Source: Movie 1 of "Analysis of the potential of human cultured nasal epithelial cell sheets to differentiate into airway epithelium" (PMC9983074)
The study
The authors make cell sheets from human nasal mucosa, intended for grafting in the middle ear, then re-culture them in different media at an air-liquid interface and test which epithelial cell types they can form.

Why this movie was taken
It belongs to a control for the culture method, using purchased normal human bronchial epithelial (NHBE) cells rather than nasal sheets. The cells were expanded in PneumaCult-Ex, seeded on 12-well culture inserts in PneumaCult air-liquid interface medium with 1 µM Y-27632 (a ROCK inhibitor), kept submerged for 1-2 weeks until confluent, then cultured at an air-liquid interface for 2-3 weeks. It is a single greyscale view taken with a high-speed camera; no fluorescent marker is mentioned. The file has 99 frames; frame rate, real duration and scale are not given. The file is captioned Movie 1, but its number in the file order could also fit Movie 2, a similar recording of re-cultured nasal cell sheets in the same medium, so the cell source is not fully certain.

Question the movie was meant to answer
Is there any movement in the cultured epithelium, and if so, where is it and what is it like?

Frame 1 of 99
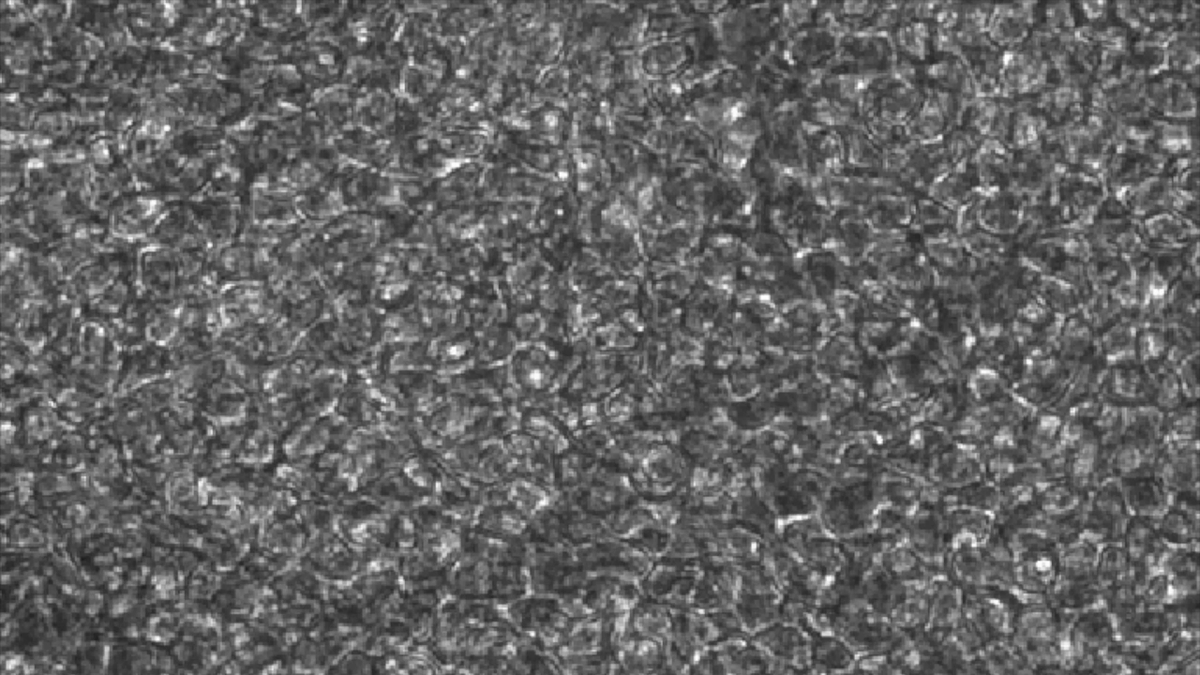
The airway epithelial cells, probably bronchial NHBE cells, form a closed, crowded sheet: small rounded-to-polygonal outlines abut one another across the whole field, with no bare gap. Contrast here comes from refraction at cell borders, apical surfaces and internal granules, so overlapping layers blur together and no cell type can be named from its outline.

In airway epithelium generally, basal cells anchored to the support act as progenitors for secretory and multiciliated cells. Exposing the apical side to air while feeding from below favours that differentiation, and confluence with tight junctions keeps the surface from flooding. A multiciliated cell builds hundreds of motile cilia, in which axonemal dynein, powered by ATP, slides microtubule doublets to bend each cilium several to more than ten times a second. Coordinated beating moves mucus; cilia on scattered or poorly aligned cells would only stir fluid locally.

The high-speed recording asks whether this culture has reached that functional stage. Beating should appear as rapid, repeated flicker confined to particular cell apices, whereas drifting debris or stage vibration would shift features together or in one direction. The bright specks and short bright edges could be ciliary tufts, mucus, granules or refractile borders. This still frame establishes confluence, but not yet ciliation or beating.

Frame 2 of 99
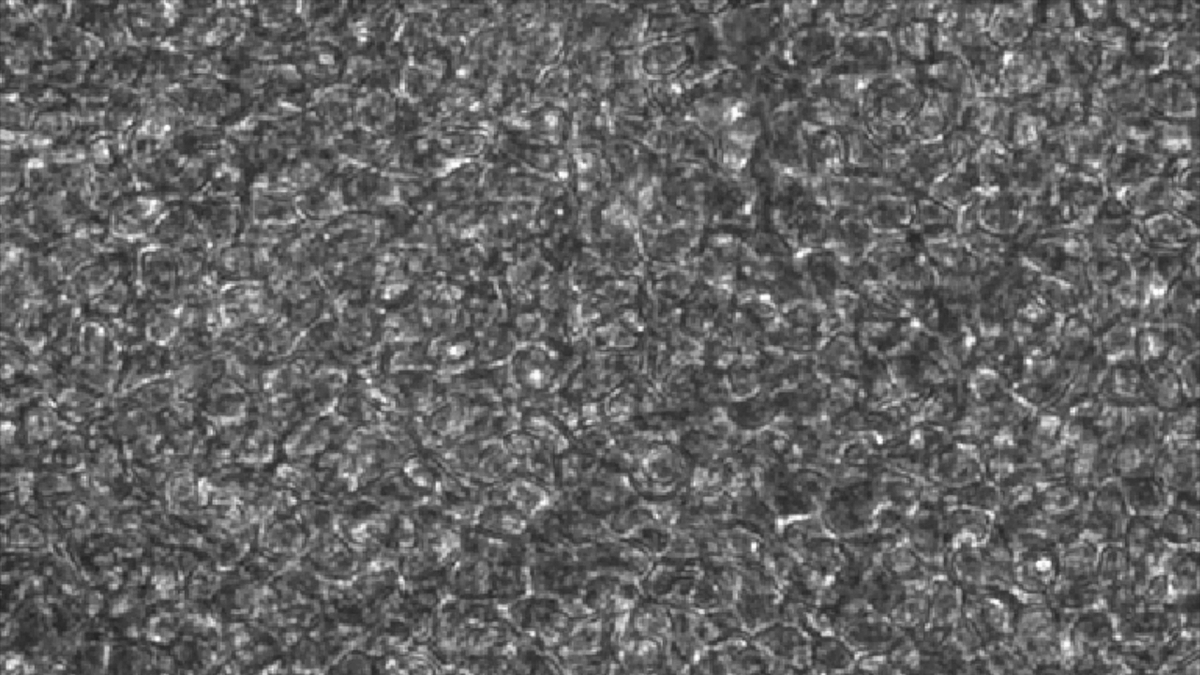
Cell apices are already changing in place over this single interval, while the sheet under them holds still. Cell borders, the bright granule-like spots and the short bright edge between the two darker cells keep their places, so the cells did not visibly crawl, round up or contract, as expected for a confluent layer held by junctions over what is probably a few milliseconds to tens of milliseconds. This also argues against stage drift or a sideways shift of the whole sheet between these two frames.

The change is uneven. A spot smaller than a cell, about one cell away from the concentrically outlined cell, brightens by roughly a tenth, while the concentrically outlined cell itself hardly alters. Across the field, nearly half of the cell-sized patches change more than twice as much as the quietest ones. Uniform camera noise would not favour some cells so strongly, whereas cilia sweeping through part of a stroke would refract light differently above ciliated cells only. One pair cannot show repetition, so beating is likely but not yet established.

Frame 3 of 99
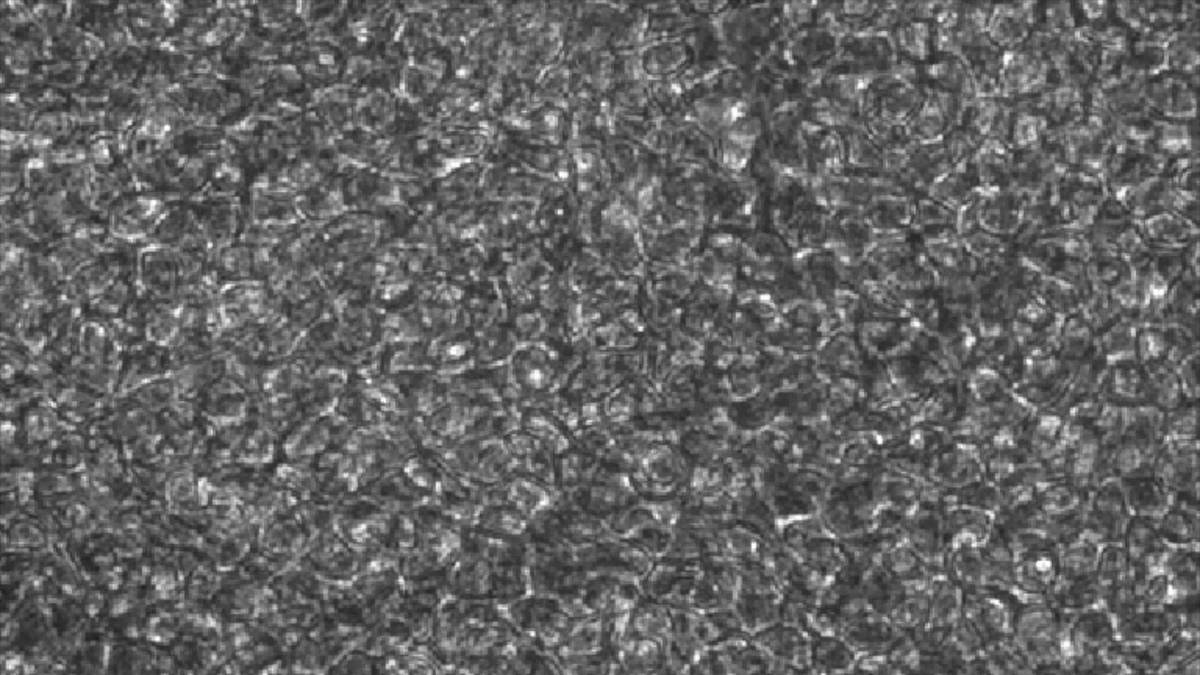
The flickering apex reverses: the small spot near the concentrically outlined cell, which had brightened, now dims to below its starting level. Over the same interval the larger darker cell brightens in one part, and the end of the bright edge beside it keeps brightening, so neighbouring apices are at different points of their own changes. Cell borders, including those of the concentrically outlined cell, keep their shape and place, and no cell shifts, contracts or leaves the layer.

A rise followed by a fall at a fixed place is what bending and recovering cilia would produce, because basal bodies hold them at the apex. It also means the tissue now differs more from the first frame than it did one frame ago, as it would if many apices were about half a cycle on. A vibration of the whole sheet would make the cells change together, which they do not. One rise and fall is still too little to call a rhythm, and no single cilium can be followed.

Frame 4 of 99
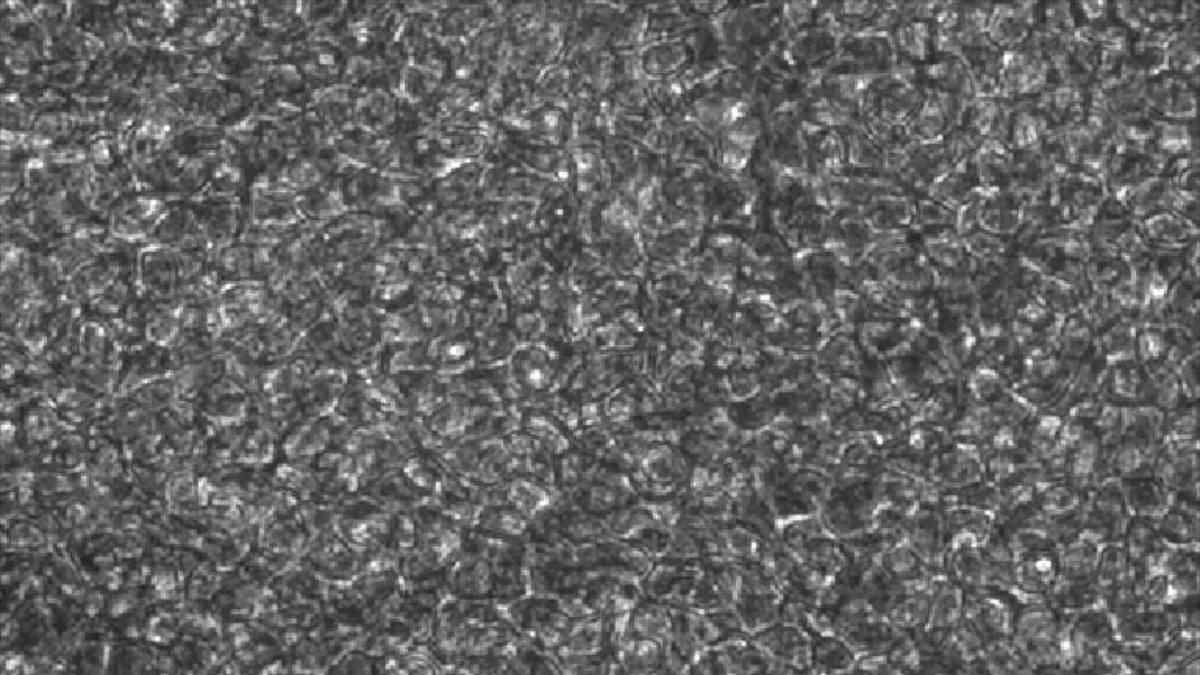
Apices across the sheet are moving through their cycles out of step. The spot near the concentrically outlined cell begins to brighten again, the end of the bright edge between the two darker cells is still getting brighter, and the larger darker cell dims after its brightening one frame earlier. Taken over the field, the tissue starts to look more like the first frame again, as it would if many apices were returning toward their starting state.

Return to a starting state fits ciliary beating, in which dynein bends each cilium and the cilium then recovers without its cell moving. Not every cell takes part visibly: the concentrically outlined cell and the darker cell just beneath the small bright arc change far less. They may lack motile cilia, or their cilia may be out of focus. Cell borders hold their shape and place, no cell contracts or is extruded, and no mucus or loose material moves over the surface, so any ciliary force is not visibly deforming the cells.

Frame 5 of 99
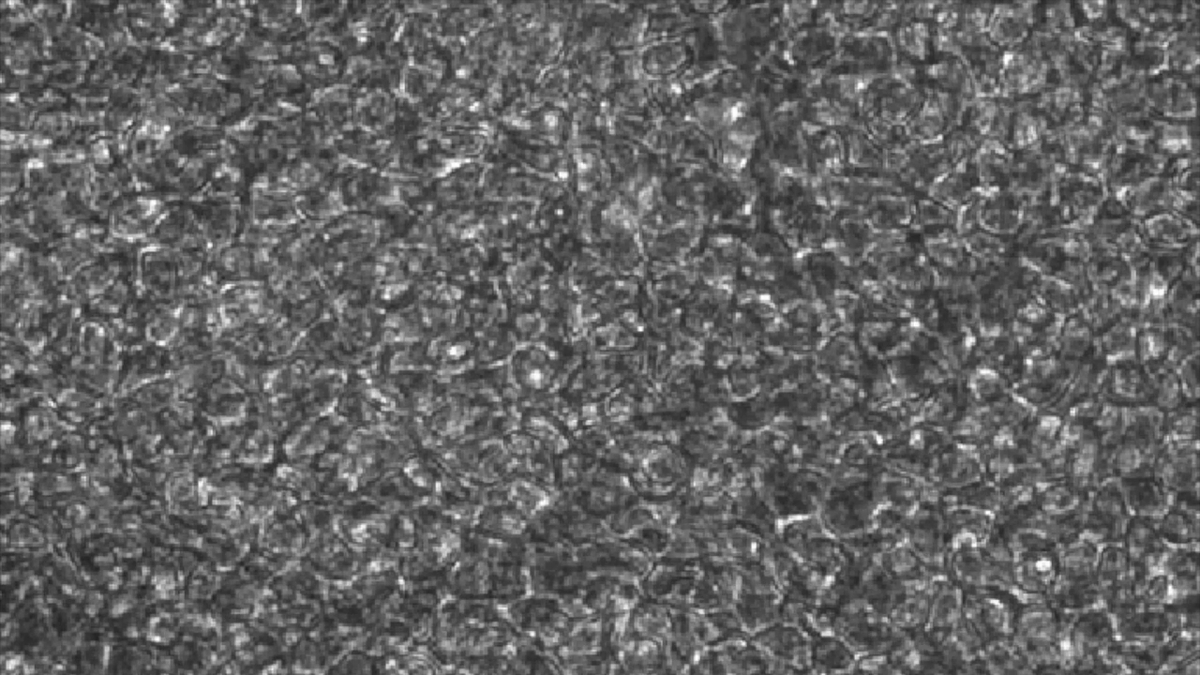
The spot near the concentrically outlined cell is bright again, three frames after its first brightening, so one apical region has now completed a full cycle in place. At the same moment the end of the bright edge between the two darker cells falls back sharply after building over three intervals, a slower cycle than the spot's. Over the field as a whole this frame resembles the first more closely than the three between them do, as expected if a common cycle length is about four frames.

Cilia fit this best: they are anchored, they return to the same place, and each cell sets its own pace. A compression step or a vibration would instead give separate cells the same timing. The cells keep their borders and neighbours, nothing is carried across the surface, and the concentrically outlined cell stays almost unchanged. With only one complete cycle seen, the regularity still has to be tested over a longer stretch.

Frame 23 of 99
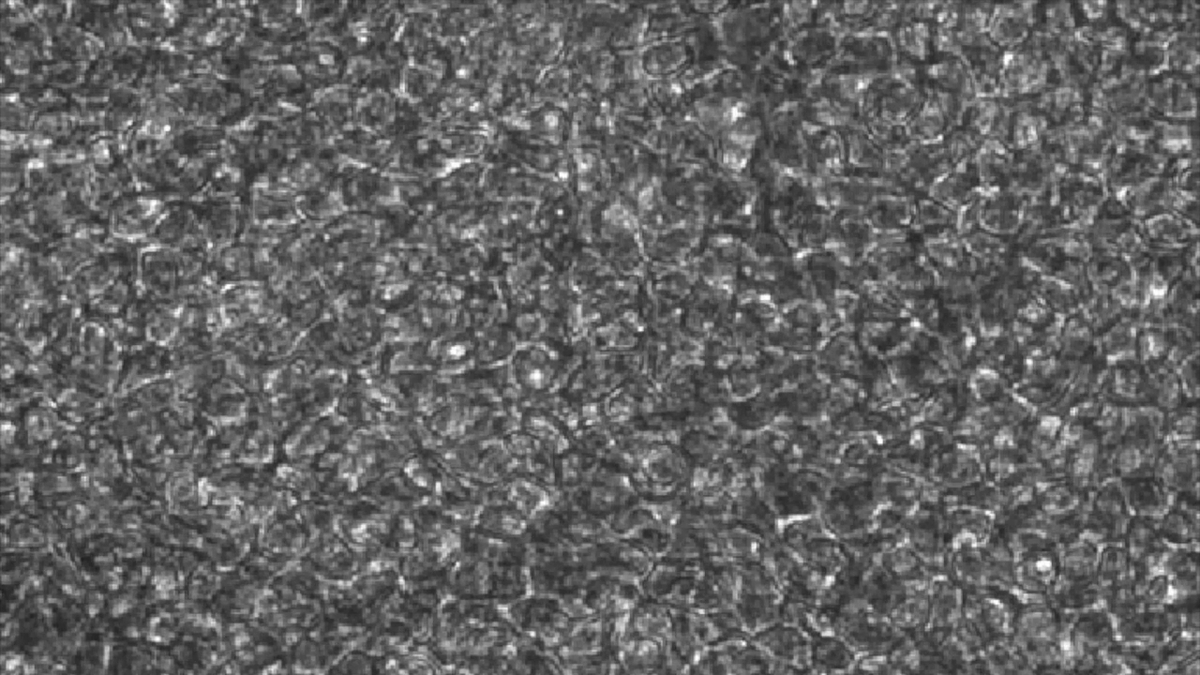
Many apices beat rhythmically through these 18 frames while the sheet beneath them stays in place. The spot near the concentrically outlined cell brightens five more times, about every 3 to 4 frames, the larger darker cell also cycles five times, and the end of the bright edge beside it only four times. Neighbouring cells keeping separate, steady rhythms is what independently beating ciliary tufts would do. Random noise has no rhythm, and vibration or compression of the whole image would give these places one shared rhythm.

Basal bodies anchor cilia in the apical cytoskeleton, so each stroke can return to its starting place and leave the cell unmoved; the borders and neighbours accordingly do not change, and no cell has been extruded or visibly contracted. The concentrically outlined cell lies in a quieter group whose flicker is much weaker. The bright granule-like spots have not been carried along, so they are probably inside cells or stuck to the surface. They cannot serve as tracers, and their stillness does not test whether the surface fluid is flowing. Individual cilia and stroke direction remain unresolved.

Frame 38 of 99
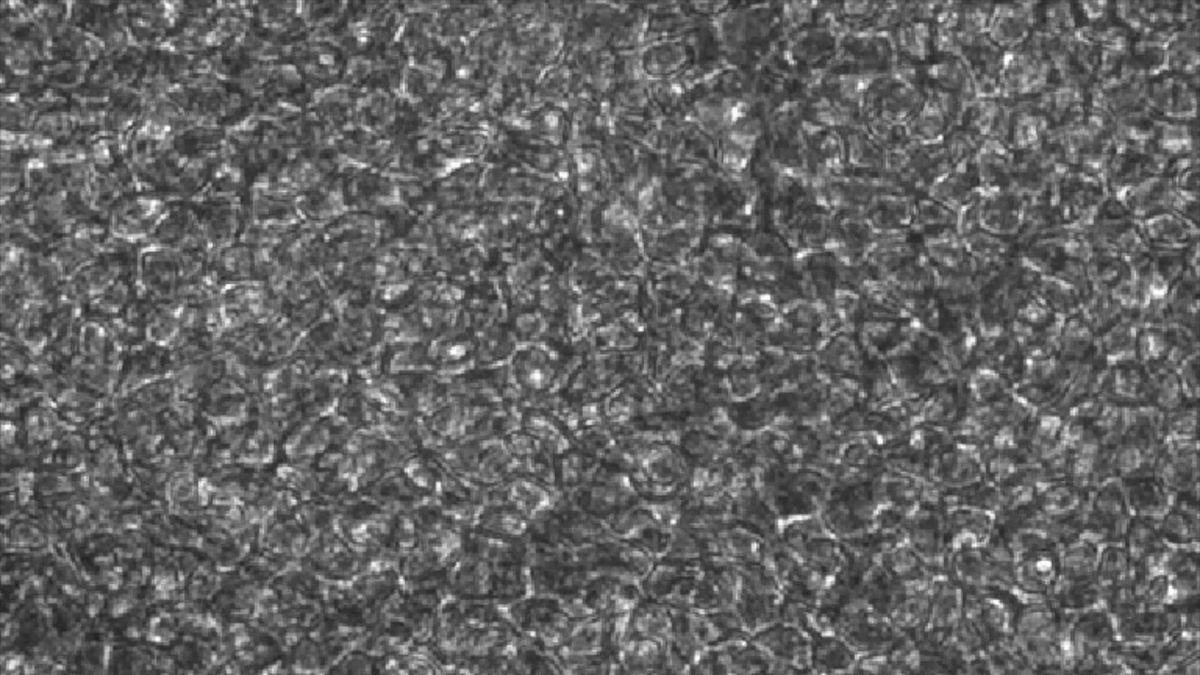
The beating continues over these 15 frames on an unmoved epithelium. The spot near the concentrically outlined cell brightens four times, the larger darker cell four times and the end of the bright edge three times, while their borders and neighbours stay as they were. This is expected if the interval lasts well under a second, because actomyosin contraction and crawling usually take seconds to minutes to displace epithelial cells visibly, whereas dynein bends cilia many times a second.

At the spot the brightening weakens by about a third without losing its rhythm, yet the tissue as a whole beats as strongly as before and neighbouring apices do not fade. The cause is therefore local: the cilia there may have changed their stroke, or two neighbouring tufts of slightly different rate may overlap there and drift out of step. These cannot be told apart here. The concentrically outlined cell and the dark-centred cell beside it stay in the quiet group, probably with few motile cilia or with cilia out of focus. Nothing loose is carried along, so fluid transport remains untested.

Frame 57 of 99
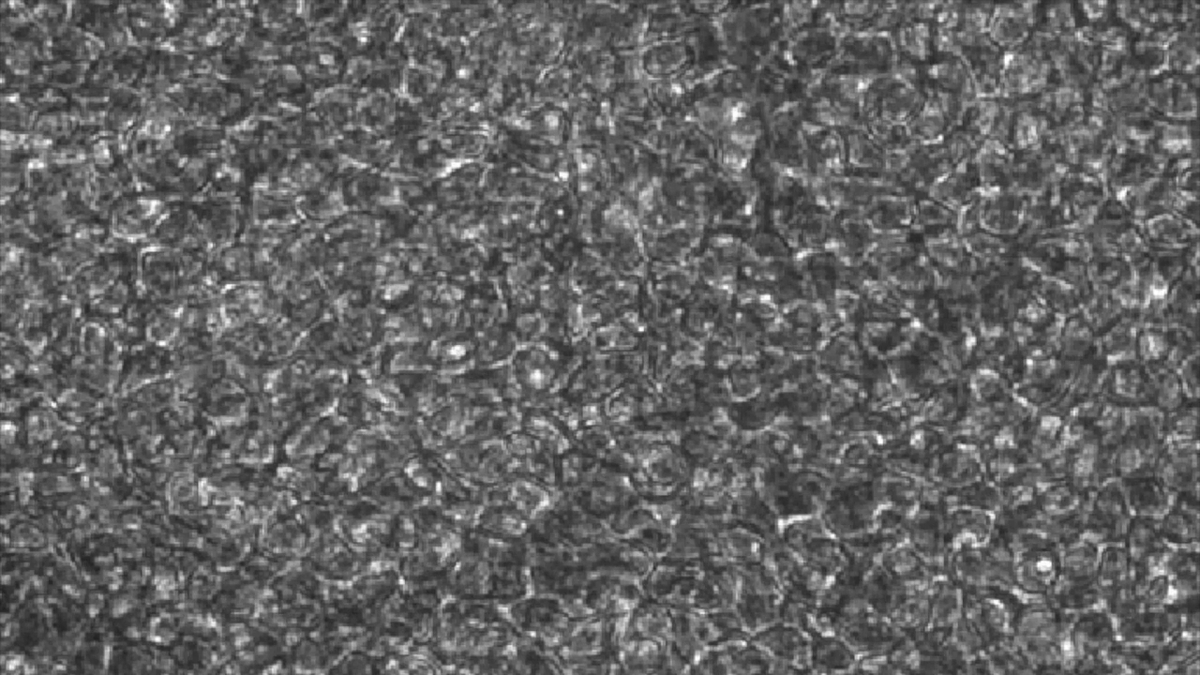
The ciliary rhythm holds steady across the tissue over these 19 frames: its strength over the field stays the same, and it neither spreads to new cells nor dies out. The larger darker cell cycles six times, the end of the bright edge beside it four times, and the spot near the concentrically outlined cell six times, regaining most of the strength it had lost. Such constancy is expected when ATP supply and dynein regulation do not change over a short recording.

The quiet group, which includes the concentrically outlined cell and the cell with the dark crescent, also stays quiet, so the difference between cells lasts and is not a passing pause. An apex covered by secretory or immature cells, which bear no motile cilia, would look like this; so would cilia lying out of focus. In airway epithelium generally, Notch signalling between adjacent cells turns one toward secretory and the other toward multiciliated fate (PMC10202488), which would mix active and quiet cells. All cells keep their borders and neighbours, the granule-like spots stay put, and no mucus crosses the sheet.

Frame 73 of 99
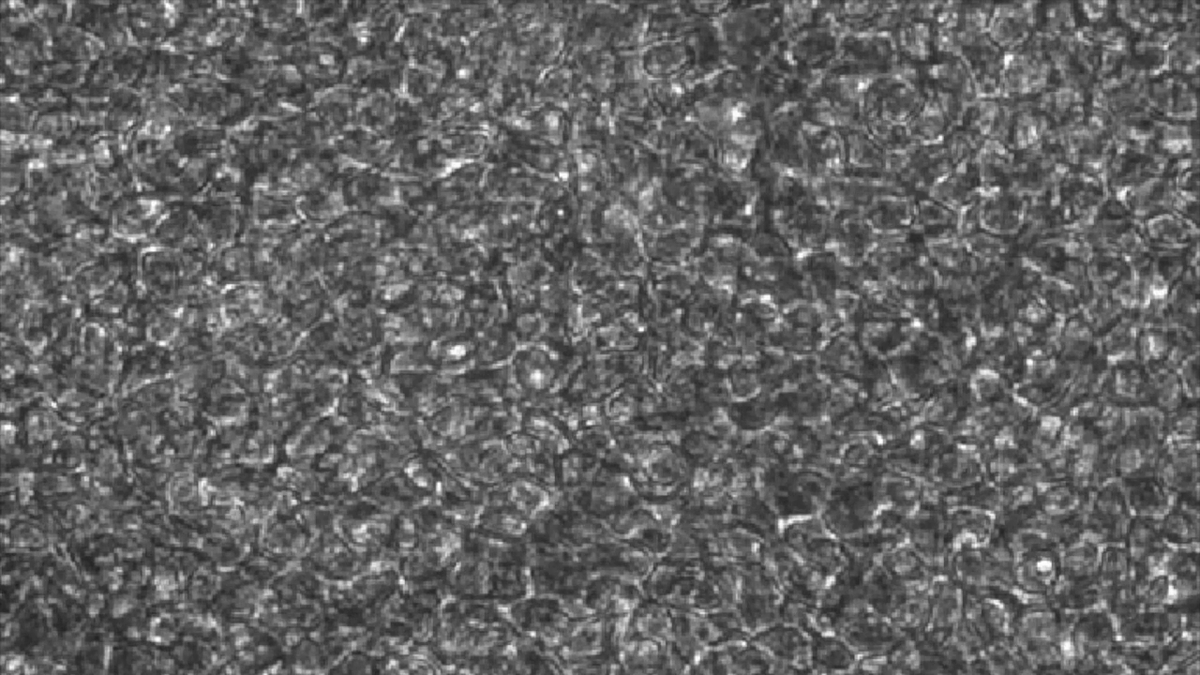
The cells keep beating in place over these 16 frames, each at its own pace and without visible coordination across the tissue. The spot near the concentrically outlined cell and the larger darker cell each brighten four times, while the end of the bright edge manages three. The cells keep their borders and neighbours, and the bright granule-like spots stay where they were.

No band of brightening or darkening passes from one cell to the next. In ciliated airway, adjacent multiciliated cells beating slightly out of phase can send metachronal waves along the surface, and hydrodynamic coupling probably helps (PMC11444503). None stands out here, although a wave carrying half of the visible flicker would have done so. Differing beat rates can explain that, because cells that do not share a rate cannot hold a fixed phase for long. It does not rule out weak or very local waves: in the zebrafish nose, patches with different beat rates still support them (PMC9940908). Beating is thus widespread, but this view gives no evidence that it is organised to move mucus one way.

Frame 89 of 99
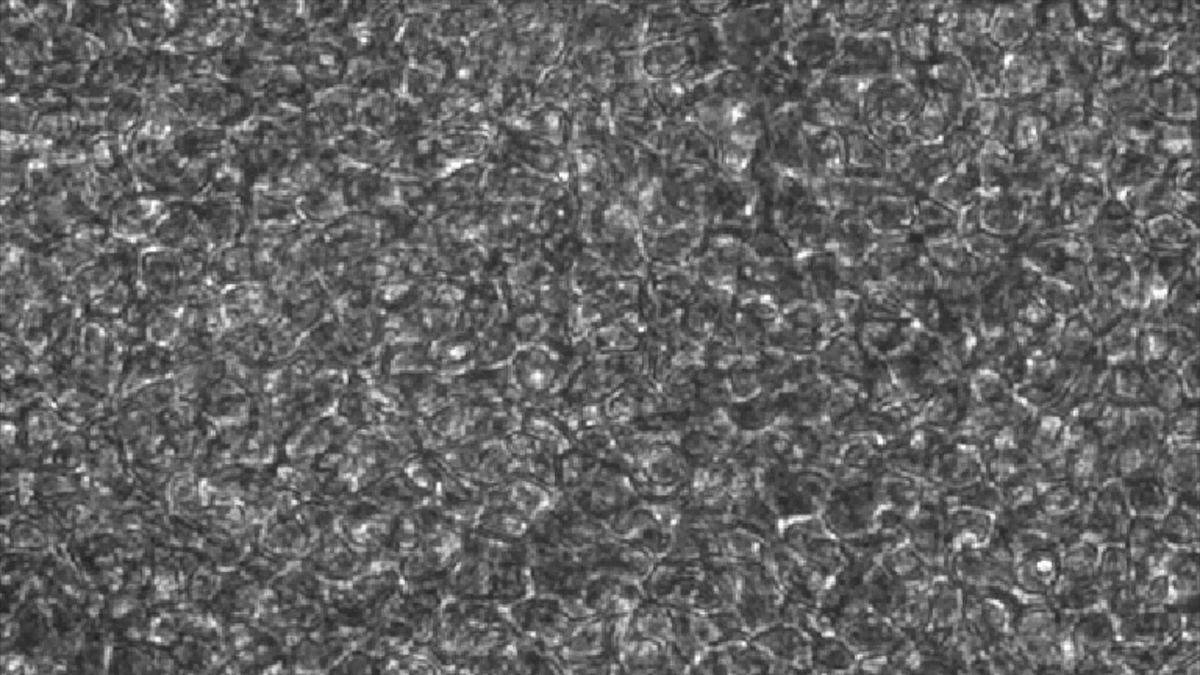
The epithelium goes on beating at an unchanged overall strength over these 16 frames. The spot near the concentrically outlined cell and the larger darker cell each brighten five times, the end of the bright edge three times, while all keep their borders and neighbours and no mucus or shed cell moves across them. The steady difference in pace fits separate ciliary tufts, each driven by its own dynein and anchored in its own cell.

Activity in many cells shows that differentiation has gone far enough to give working cilia. In nasal cultures elsewhere, cilia covered about 4% of the surface after 7 days at the air-liquid interface, 13% after 14 and 27% after 21, reaching a plateau near day 29 (PMC9240208), so a mixture of beating and quiet cells at 2-3 weeks is expected. The quiet group around the concentrically outlined cell and the cell with the dark crescent may be secretory or still immature, although cilia out of focus would look much the same.

